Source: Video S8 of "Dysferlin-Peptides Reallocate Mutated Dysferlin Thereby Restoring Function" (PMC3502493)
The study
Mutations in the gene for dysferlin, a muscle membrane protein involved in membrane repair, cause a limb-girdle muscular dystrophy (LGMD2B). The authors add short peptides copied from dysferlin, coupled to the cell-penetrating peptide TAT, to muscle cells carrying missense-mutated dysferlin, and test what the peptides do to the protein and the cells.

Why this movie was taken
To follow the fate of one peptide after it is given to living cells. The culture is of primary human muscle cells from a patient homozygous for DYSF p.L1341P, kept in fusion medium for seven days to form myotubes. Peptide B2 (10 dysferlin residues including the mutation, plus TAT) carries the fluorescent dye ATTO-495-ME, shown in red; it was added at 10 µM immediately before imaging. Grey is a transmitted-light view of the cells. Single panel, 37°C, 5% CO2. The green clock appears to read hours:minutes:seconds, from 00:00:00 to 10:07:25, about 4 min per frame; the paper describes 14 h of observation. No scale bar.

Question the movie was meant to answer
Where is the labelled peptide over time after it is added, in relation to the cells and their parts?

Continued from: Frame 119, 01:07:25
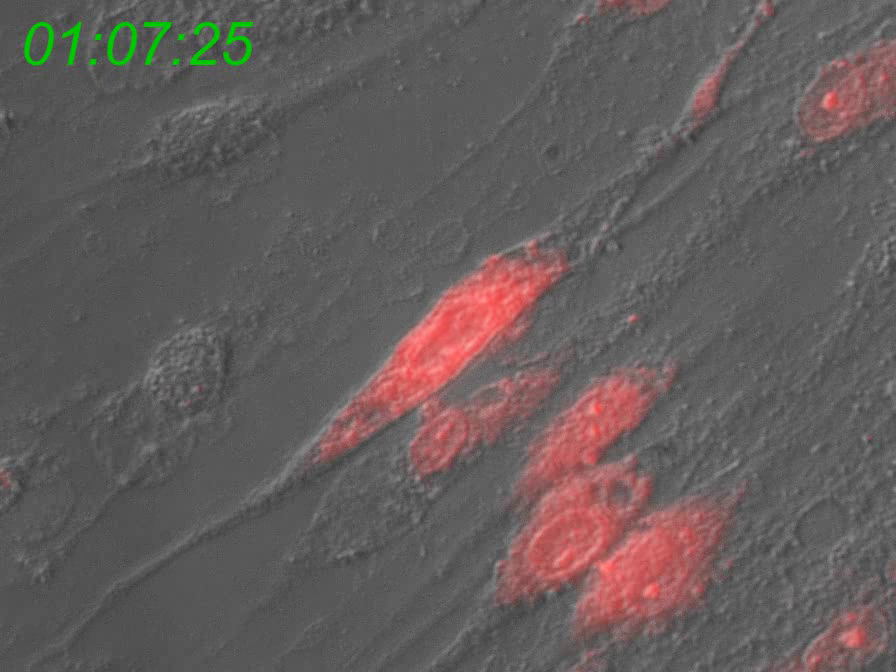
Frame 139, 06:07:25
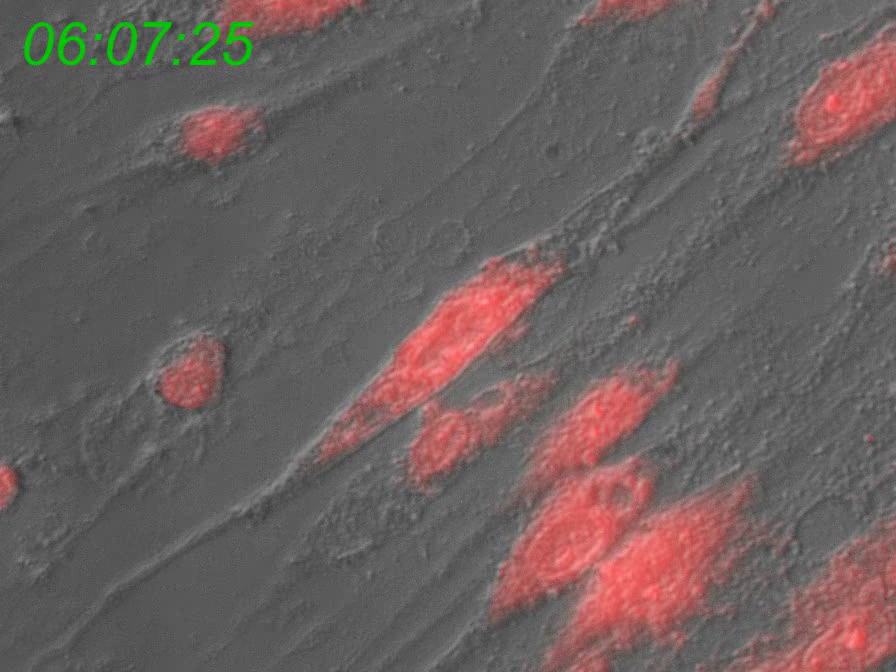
B2 uptake now splits into early filling that levels off and a slow, late entry. Cells already labelled at 01:07:25 gain most of their remaining signal by about 01:52:25. Those nearest the deposit then change little, as expected once binding sites near saturation or entry balances loss, while two more distant cells go on gaining modestly. Nucleoli stand out less as their surroundings fill.

On the far side of the granular cell, entry follows the nucleus-first order seen earlier. The rounded cell has only two specks at 01:07:25; by 01:37:25 B2 fills a compact oval around them, probably the nucleus with its nucleoli, and then spreads into adjacent cytoplasm. The outlying spindle cell starts with one small body at 01:37:25 and fills its central region over hours. Both coarsened and blebbed about an hour or more before detectable entry, so their membranes may have failed gradually. The rest of their cytoplasm and their processes stay dark, so strong local capture probably dominates.

The smooth expansion at the end of the cell beside the granular one becomes granular but stays unlabelled, like the blebs. It may be sealed off or contain little that binds B2.

The granular cell dims slightly relative to its neighbours, perhaps through bleaching, degradation or peptide loss. Cells and granules barely move over five hours, which is unusual for healthy muscle cells at 37°C. Many labelled cells are therefore probably injured or dead, making leakage a serious alternative to physiological uptake.

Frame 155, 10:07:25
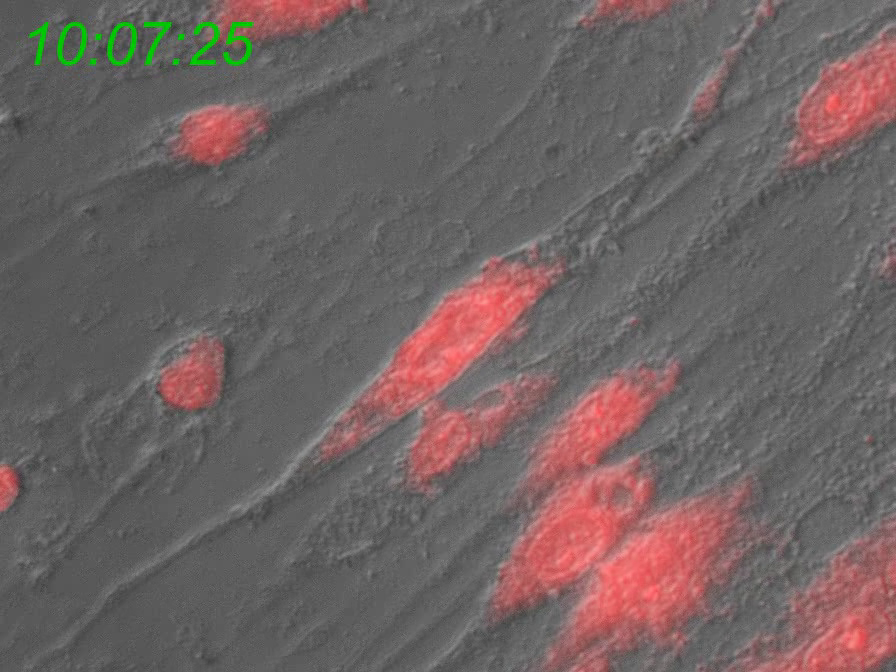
The labelled cells have reached a near-steady state and hold B2 in place for four more hours. Label persists in the early-filled cells, including the granular one, whose slight dimming does not clearly continue relative to its neighbours, so progressive loss of peptide is less likely. The cell with the vacuole still shows a nuclear rim and internal bodies, and its vacuole stays dimmer than the cytoplasm, so B2 is not concentrated there. On the far side, the outlying spindle cell's central region gains label slowly and extends a little outward, while the rounded cell gains less. The blebs, the expanded end of the cell beside the granular one and many processes remain unlabelled, so B2 stays near nuclei and the dense cytoplasm around them.

B2 neither concentrates at the plasma membrane nor gathers into moving or growing vesicles, so nothing visible suggests delivery to dysferlin's usual site or lysosomal clearance. L1341P dysferlin aggregates in the endoplasmic reticulum (PMC8741482), which lies within the labelled cytoplasm, but overlap at this scale does not show binding. Tight binding to RNA and proteins probably holds B2, although the dye cannot show whether the peptide is intact. Granules, blebs and cell outlines remain almost motionless, which keeps injury or death a strong explanation for both uptake and retention; a viability marker would be needed to decide.

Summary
Peptide B2 gathers at local surface sites, gains access to cells one by one after they begin to look injured, and is held by binding inside them. Within minutes one deposit disappeared while another grew between two cells. From about 04:30 to 06:00 the long granular cell, probably a myotube, coarsened. B2 then marked its margin, surrounded an internal oval from 07:00, and filled its middle by 10:50. Its fronts crept on until about 22:25, as expected if binding slows diffusion. Other cells coarsened from about 11:00 onward without visible B2. Several were labelled by 52:25, often first at nuclear rims and internal bodies, and their cytoplasm filled by 01:07:25. Others filled from small bodies outward after 01:07:25, and from about six to ten hours little changed.

Smooth, rounded outlines, probably membrane blebs, were absent at 06:30, present beside one cell at 13:10 and beside several by 22:25, and enlarged later without taking up visible B2. With the near-motionless contents afterwards, they make injury a likely route for much of the uptake. The movie cannot tell whether the peptide, illumination of the dye or prior stress caused it.

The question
The movie answers this partly. B2 is first seen as surface-associated spots (00:00:00, 06:40), then inside one cell (13:10, 22:25), and finally in the nuclei and cytoplasm of several cells (01:07:25 to 10:07:25), with later cells labelled mainly in a compact central region, probably the nucleus. Bright bodies inside nuclei are probably nucleoli, and a vacuole stays dimmer than its surroundings. B2 is not visibly enriched along the plasma membrane, and blebs and some processes remain unlabelled.

Uptake is clear, but its route is not. Without optical sections, organelle markers or a viability dye, exact compartments and living delivery cannot be established. The dye also cannot show that the peptide is intact or bound to dysferlin.

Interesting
1. Coarsening preceded B2 entry by about a minute in the granular cell, and by at least ten minutes to more than an hour in others, several of which also blebbed first. Membrane failure may open the way for B2. In other cells a dye coupled to TAT caused blebbing and leakage when illuminated, but dye and TAT uncoupled did not (PMC3056768). Whether this dye acts the same way is untested here. I am confident of the order, less so of the cause. Image with a membrane-impermeant DNA dye and a calcium reporter, comparing unlabelled B2, TAT alone, dye alone, no peptide, reduced light, an unilluminated field and healthy donor cells.

2. B2 spread as a slow, ragged front and stayed for hours, so binding probably outweighs free diffusion. I am fairly confident of retention, but not of the partners. Photobleaching recovery, RNase treatment of permeabilized cells and a scrambled TAT peptide would test this.

3. In several cells, nuclear rims or bright internal bodies were labelled before most of the cytoplasm. RNA-rich nucleoli may capture scarce peptide first. In intact HEK293 cells labelled TAT instead made cytosolic dots (PMC6109075), so this order may mark leaky cells. I am moderately confident; confocal imaging with nucleolar and nuclear-envelope markers would decide, and TAT alone would show whether the dysferlin sequence matters.

